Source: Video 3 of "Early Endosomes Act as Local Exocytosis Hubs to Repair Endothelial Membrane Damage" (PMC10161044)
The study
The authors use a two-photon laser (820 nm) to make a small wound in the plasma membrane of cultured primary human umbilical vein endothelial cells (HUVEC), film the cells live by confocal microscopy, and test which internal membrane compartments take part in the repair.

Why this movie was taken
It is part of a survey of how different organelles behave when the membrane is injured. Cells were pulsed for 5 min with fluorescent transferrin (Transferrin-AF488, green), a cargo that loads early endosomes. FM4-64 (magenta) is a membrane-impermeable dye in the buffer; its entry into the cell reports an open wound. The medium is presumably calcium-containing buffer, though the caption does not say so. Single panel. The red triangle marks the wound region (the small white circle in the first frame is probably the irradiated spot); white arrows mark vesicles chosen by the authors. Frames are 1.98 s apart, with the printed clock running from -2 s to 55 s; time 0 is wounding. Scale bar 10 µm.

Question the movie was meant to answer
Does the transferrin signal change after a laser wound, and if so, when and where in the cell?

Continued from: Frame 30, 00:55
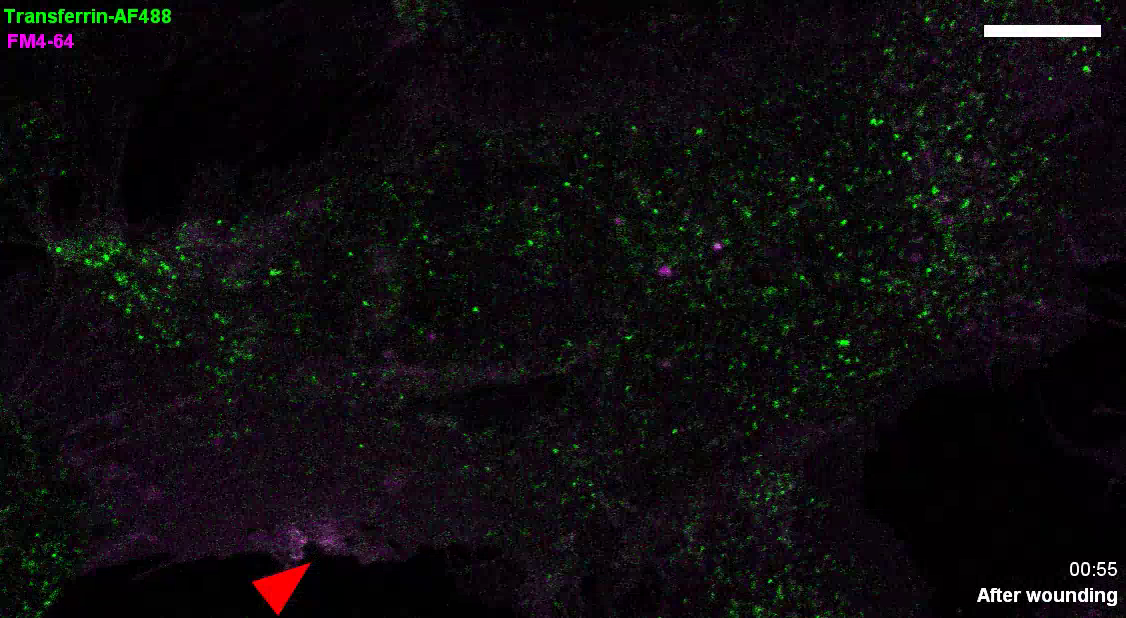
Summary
Endothelial cells take up transferrin by clathrin-mediated endocytosis, pass it through early endosomes and recycle it to the surface. Before wounding (-2 s), hundreds of loaded endosomes fill the cell, with a dense group at its tapered end. By 1 s, most endosomes within about 12 µm of the wound lose their punctate signal, leaving a haze that fades over the next seconds. By 3 s, partial loss reaches about 35 µm, with roughly three in ten puncta gone at 25-35 µm; by 7 s it is nearly half, while many endosomes on the far side and in the tapered end persist. Inflowing calcium probably triggers fusion with the plasma membrane, releasing or dispersing cargo, but neither calcium nor fusion is shown directly. After about 7 s the response slows: bright survivors mostly hold position, as they did before wounding, fainter ones dim gradually, largely through bleaching or defocus, and the depleted region is not refilled by 55 s. FM4-64 doubles at the margin by 1 s, fills the wound-side lamella with a weak haze by about 7 s, and then gains only slowly in a patch beside the notch. Dye entry has probably slowed or stopped, consistent with resealing, though saturated local membranes could look similar.

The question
Yes. The transferrin signal falls after wounding, first around the hole by 1 s, then with distance through the cell over the next few seconds. Comparing the two pre-wound frames with 1, 3 and 7 s shows the onset and spread; 23 to 55 s show that the deficit lasts. No transferrin-loaded endosomes visibly gather at the wound. The movie clearly answers when and where the signal changes, but only partly answers why. Exocytosis fits best because the loss is fast, graded from the wound and lasting, and because transferrin blurs before it leaves. Nearly complete loss matches the FM4-64-filled lamella, but partial loss extends well beyond it, so direct damage is not enough. In a companion recording, surface transferrin receptor appears where early endosomes vanish, and related work on HUVEC reports calcium-evoked exocytosis of early endosomes within seconds (PMC11672324). Rupture remains possible in this cell; defocus is unlikely because neighbours and distant endosomes are spared at the onset. Nor does this single cell show that these endosomes are needed for repair.

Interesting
First, the probable neighbouring cell beside the wound, roughly 22 µm away, has lost under a tenth of its puncta at 3 s and gains no FM4-64 haze, while about four in ten endosomes at similar distance in the wounded cell disappear. The trigger is probably confined to the wounded cell (moderate to high confidence). Membrane labelling and calcium imaging across both cells would test this.

Second, many endosomes survive beside others that vanish, especially at the tapered end. Survivors may receive too little calcium, lie too far from the plasma membrane or belong to a less fusion-competent pool (low to moderate confidence). In myoblasts, early endosomes fuse where they already lie rather than migrating to the injury (PMC10667805), so position could matter. Uniform calcium uncaging with Rab5, Rab11 and VAMP markers would separate distance from identity, and TIRF with a pH-sensitive transferrin receptor would detect fusion.

Third, discrete FM4-64 spots switch on in place: about 20 µm from the wound by 1-7 s, one at about 39 µm by 7 s, and two bright ones at about 40 µm by 15 s. They then hardly move, and the farther ones lie outside the dye haze. They may be larger compartments opening to the medium by fusion, distant membrane uptake or surface debris (low confidence). Dye washout, z-stacks, lysosome or Weibel-Palade body markers and unwounded controls would distinguish these.

